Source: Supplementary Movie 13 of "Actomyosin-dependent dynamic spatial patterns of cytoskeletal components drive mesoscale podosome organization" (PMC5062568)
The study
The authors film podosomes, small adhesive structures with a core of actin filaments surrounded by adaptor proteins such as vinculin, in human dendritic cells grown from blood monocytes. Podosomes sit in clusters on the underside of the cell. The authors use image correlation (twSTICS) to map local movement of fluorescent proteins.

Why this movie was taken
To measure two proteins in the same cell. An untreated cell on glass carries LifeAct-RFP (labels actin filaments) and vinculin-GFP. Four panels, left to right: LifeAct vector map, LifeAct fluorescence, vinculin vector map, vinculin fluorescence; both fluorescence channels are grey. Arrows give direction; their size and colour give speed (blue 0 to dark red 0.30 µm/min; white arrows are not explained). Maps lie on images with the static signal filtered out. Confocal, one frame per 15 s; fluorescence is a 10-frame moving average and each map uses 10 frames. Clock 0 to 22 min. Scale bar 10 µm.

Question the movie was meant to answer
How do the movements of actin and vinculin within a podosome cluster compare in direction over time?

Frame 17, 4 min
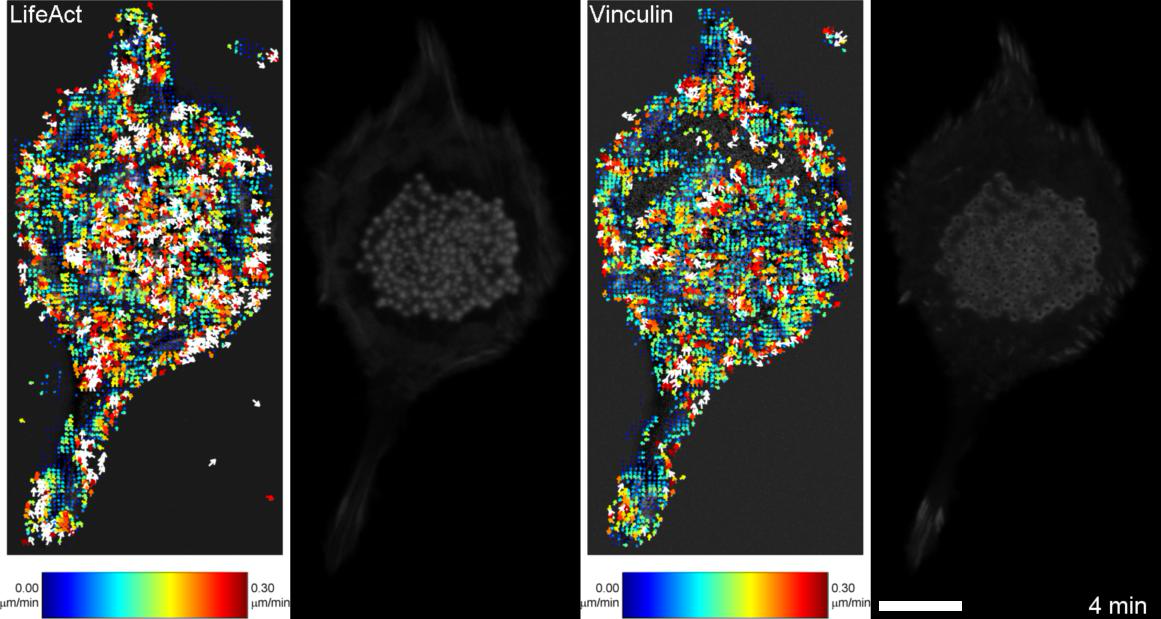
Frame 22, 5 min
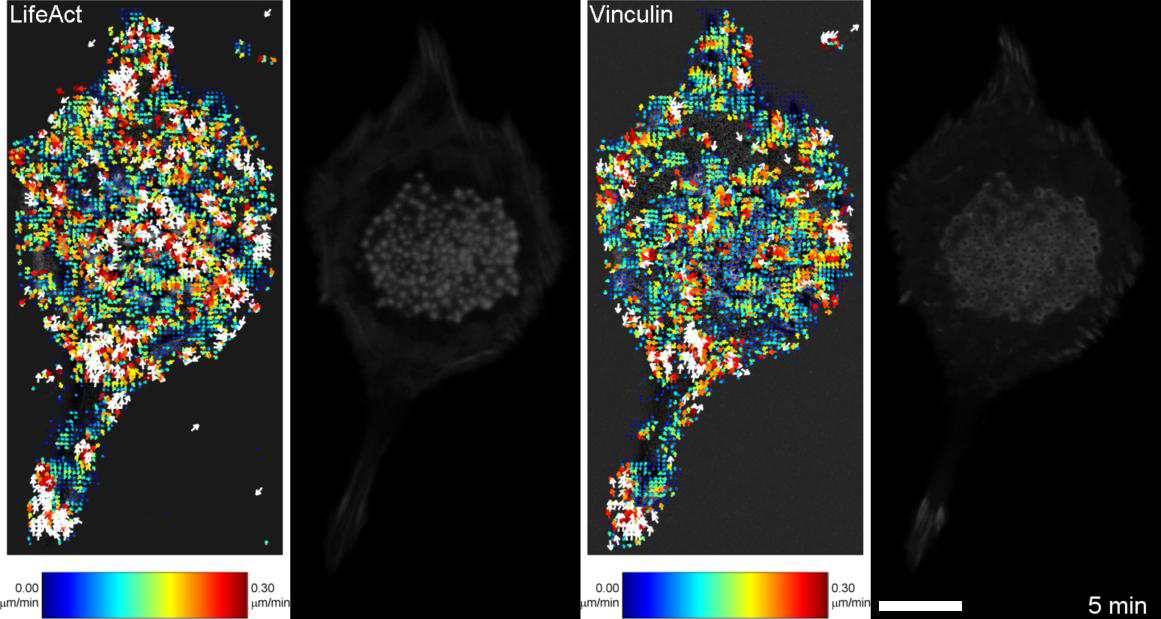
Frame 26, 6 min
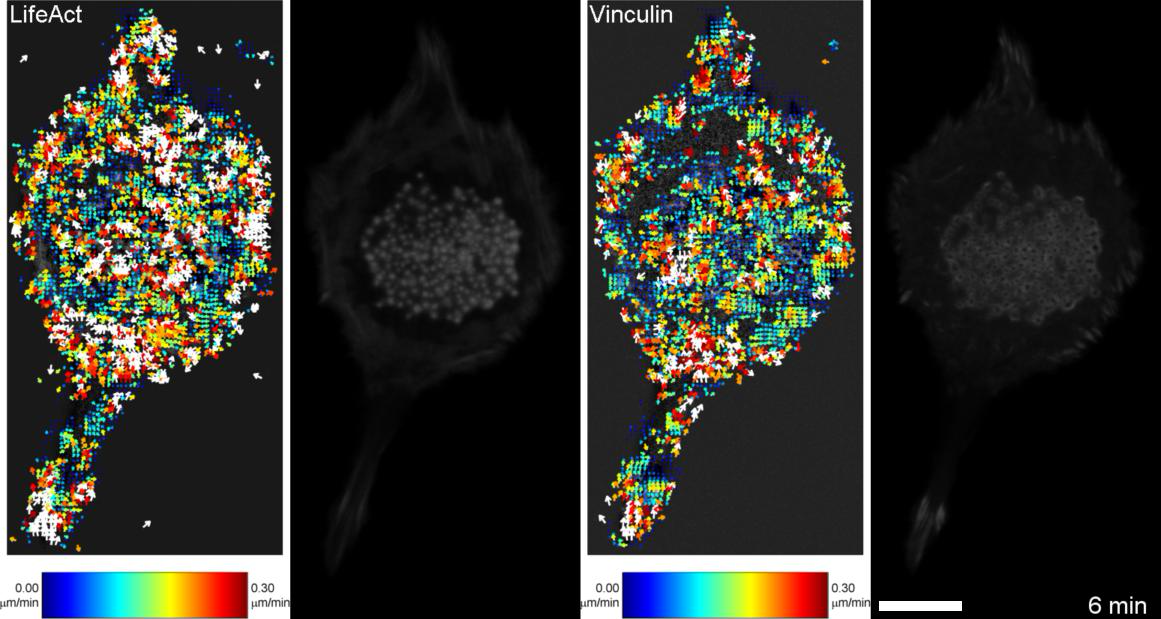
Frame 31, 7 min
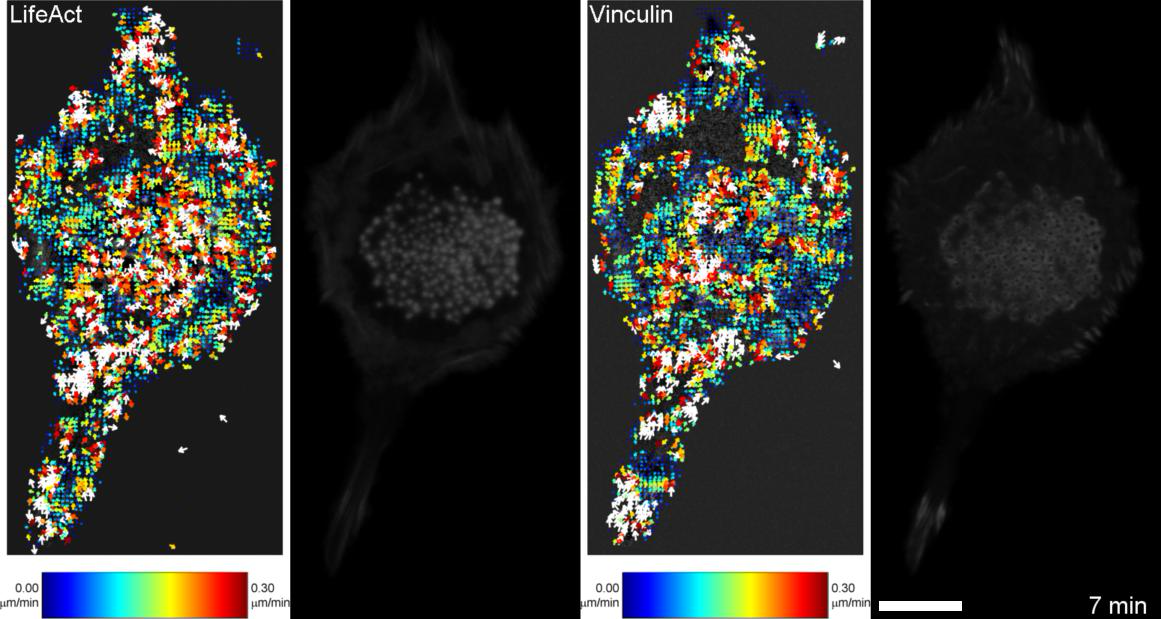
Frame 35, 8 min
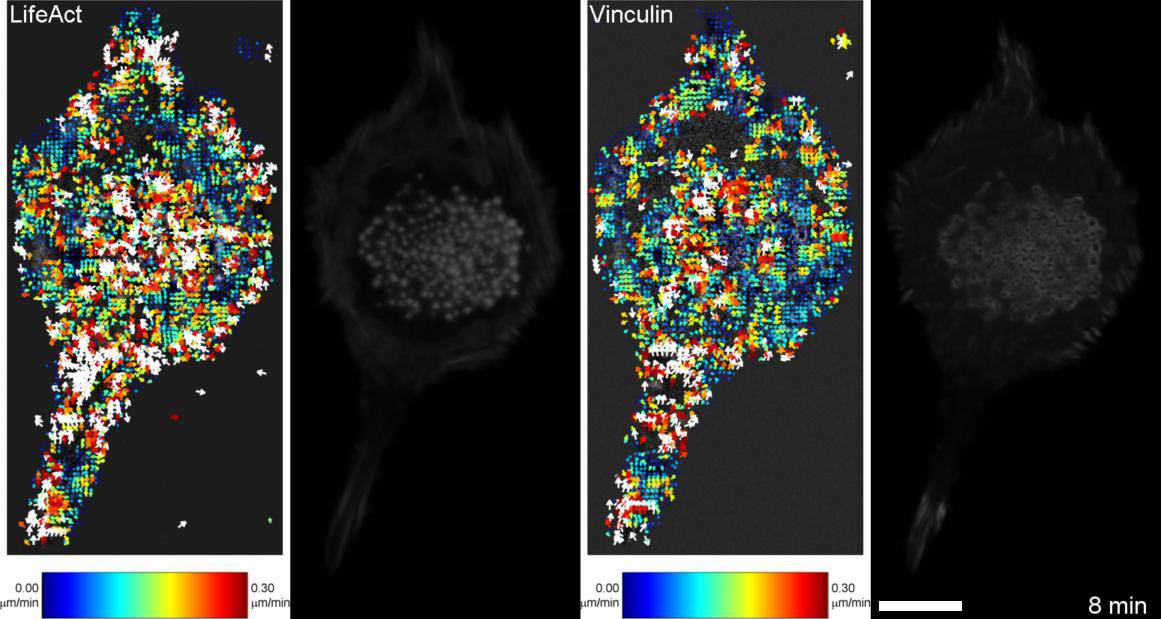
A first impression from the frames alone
One-sided podosome loss begins minutes before the neighbouring cell edge retracts. In the frames, cores and rings thin at the tail-side shoulder from about 4 min and that shoulder has collapsed by 9 min, while the far half stays packed. Only then, at about 10-15 min, does the adjacent margin draw in and lose a vinculin streak, with a shared LifeAct and vinculin burst. Podosomes are known adhesions, so losing them could remove local anchorage. Inference: cluster remodelling may predict or permit edge retraction, or one polarised contractility signal may act first on podosomes and later on the cortex. One event in one cell gives the order, not the cause.

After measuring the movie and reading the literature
One-sided podosome loss with mixed edge timing
In one immune cell, small adhesive structures called podosomes thinned out on one side six to seven minutes before the left cell edge pulled in by under two micrometres, but the edge facing the deepest loss was already creeping inwards at or before that loss, so a fixed order of podosomes first, edge second is not shown.

The first reader saw podosomes disappear from one side of a cluster and, minutes later, the neighbouring cell edge draw in. The claim needs three tests: timing in the same sector, the same order in other cells, and loss without retraction being rare. Timing came out mixed. Cause could not be tested at all.

In Movie 13 the loss is real. The upper-left shoulder lost about 70% of its vinculin and 79% of its LifeAct, half of it by frames 23-24, while the opposite side brightened. The left margin was still until about frame 40 and then moved in by about 1.6 µm, half of it by frame 54; four thresholds agree. A vinculin streak there faded slowly and vanished with the edge. The burst in the vector maps peaks at frame 53 and is probably the edge moving.

The margin actually facing the lost shoulder, however, was already creeping inwards by frame 13, with 93% of vinculin still present, and kept doing so. Beside the left margin, cores had recovered to their starting number or more when that margin retracted. In this cell 5 of 7 sectors show podosomes first and 2 of 7 the edge first; only 3 have a long lead. The lagged correlation has excesses in both directions. A later emptying of the shoulder brought no second left retraction, though the movie ends too soon to decide.

Across four cells in three movies, sectors that lose podosomes usually retract: 30 of 35, against 3 of 42 without loss. Most of these are in the two migrating cells of Movie 10, where a common polarity aligns both events. In Movie 16, 2 of 2 loss sectors did not retract in 7 min. Order was podosomes first in 20, edge first in 9 and tied in 1 of the 30; one migrating cell is 6 to 5. These are not independent samples.

The source paper shows this cell at one time point for directional correlation and describes rear dissolution in a moving cluster elsewhere. The nearest paper opened, PMC3037472, already states that podosomes at the back of a dendritic-cell cluster disassemble to allow translocation. What remains new is a timing that does not hold up as a rule.

I conclude that this is known side-specific turnover in one slowly shifting cell, with a late left-edge step as a focal adhesion is lost. That podosome loss permits or predicts retraction is untested. Scoring flank loss against edge movement in many non-migrating cells, with raw frames, would settle it.

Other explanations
(a) Podosome loss releases or predicts the nearest edge (about 10%). For: 20 of 29 untied sectors have loss first; long lead at the left margin. Against: the facing margin creeps at or before the loss; cores beside the left margin had recovered when it retracted; deepest loss and largest retraction are 50-80 degrees apart; Spearman of loss with later retraction 0.41-0.44, p 0.05-0.07, and rotated maps do better (0.68 against 0.19, partly driven by spikes). In Movie 13 the lagged correlation exceeds the rotation maximum at -20 and -16 frames (0.22 and 0.18, EDGE first) as well as at +36 and +40 (0.24 and 0.35), and slightly at +4 to +12 (at most 0.08 in size): no clear order. In Movie 16 the only excess is edge first (0.39 at -12 frames). In Movie 10 cell 1 the correlation is high at nearly all lags, highest at +20 and +36 to +40 (0.60); in cell 2 it peaks at 0 to +4.
(b) One contractile signal reaching podosomes before cortex (about 10%; could be the mechanism of the best explanation). For: the authors' review file says myosin activation dissolves podosomes. Against: no readout; order mixed.
(c) Coincidence of two fluctuations in one cell (about 5%). For: the shoulder refills and empties again without further left retraction.
(d) Drift, bleaching, focus or threshold artefact: practically excluded.

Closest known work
PMC3037472 (opened, passages) is nearest: in migrating DCs new podosomes form at the cluster front and those at the back disassemble to allow translocation. Same: one-sided loss coupled to cell shift. Differs: no delay to edge retraction in the passages read. Left as new: only a sector-by-sector timing in a nearly stationary cell, and that timing is mixed.
PMC1885947 (opened, passages): DC kymographs, one edge advances in parallel with retraction of the other; not timed against podosomes.
PMC5062568 (source, opened): rear dissolution in a moving cluster.
PMC11217342 (abstract only): local contractility makes focal adhesions slide and disassemble. PMC5802837 (abstract only): LSP1, supervillin and myosin in podosome turnover.
Seven searches (25-27, 33-35, 37) gave no title or opening reporting podosome loss minutes before retraction; full texts were not searched.

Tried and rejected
My first reading, that the whole tail-side margin waits for podosome loss, was rejected after timing each sector: the facing margin creeps early. Averaged-sector timing in Movie 10 (25% loss at frames 14 and 16, 25% retraction at 33 and 19) looked like a consistent lead, but sectors were chosen after seeing retraction, percent loss saturates and the mask follows the edge; single sectors are mixed. Drift, bleaching and threshold artefacts rejected. Sectors of tail and top spikes have unreliable edges and were left out of the counts. The tail registration of 20 px was not interpreted. Movie 1 viewed, not measured (3 min frames, several clusters); Movies 4 and 8 barely show an edge.

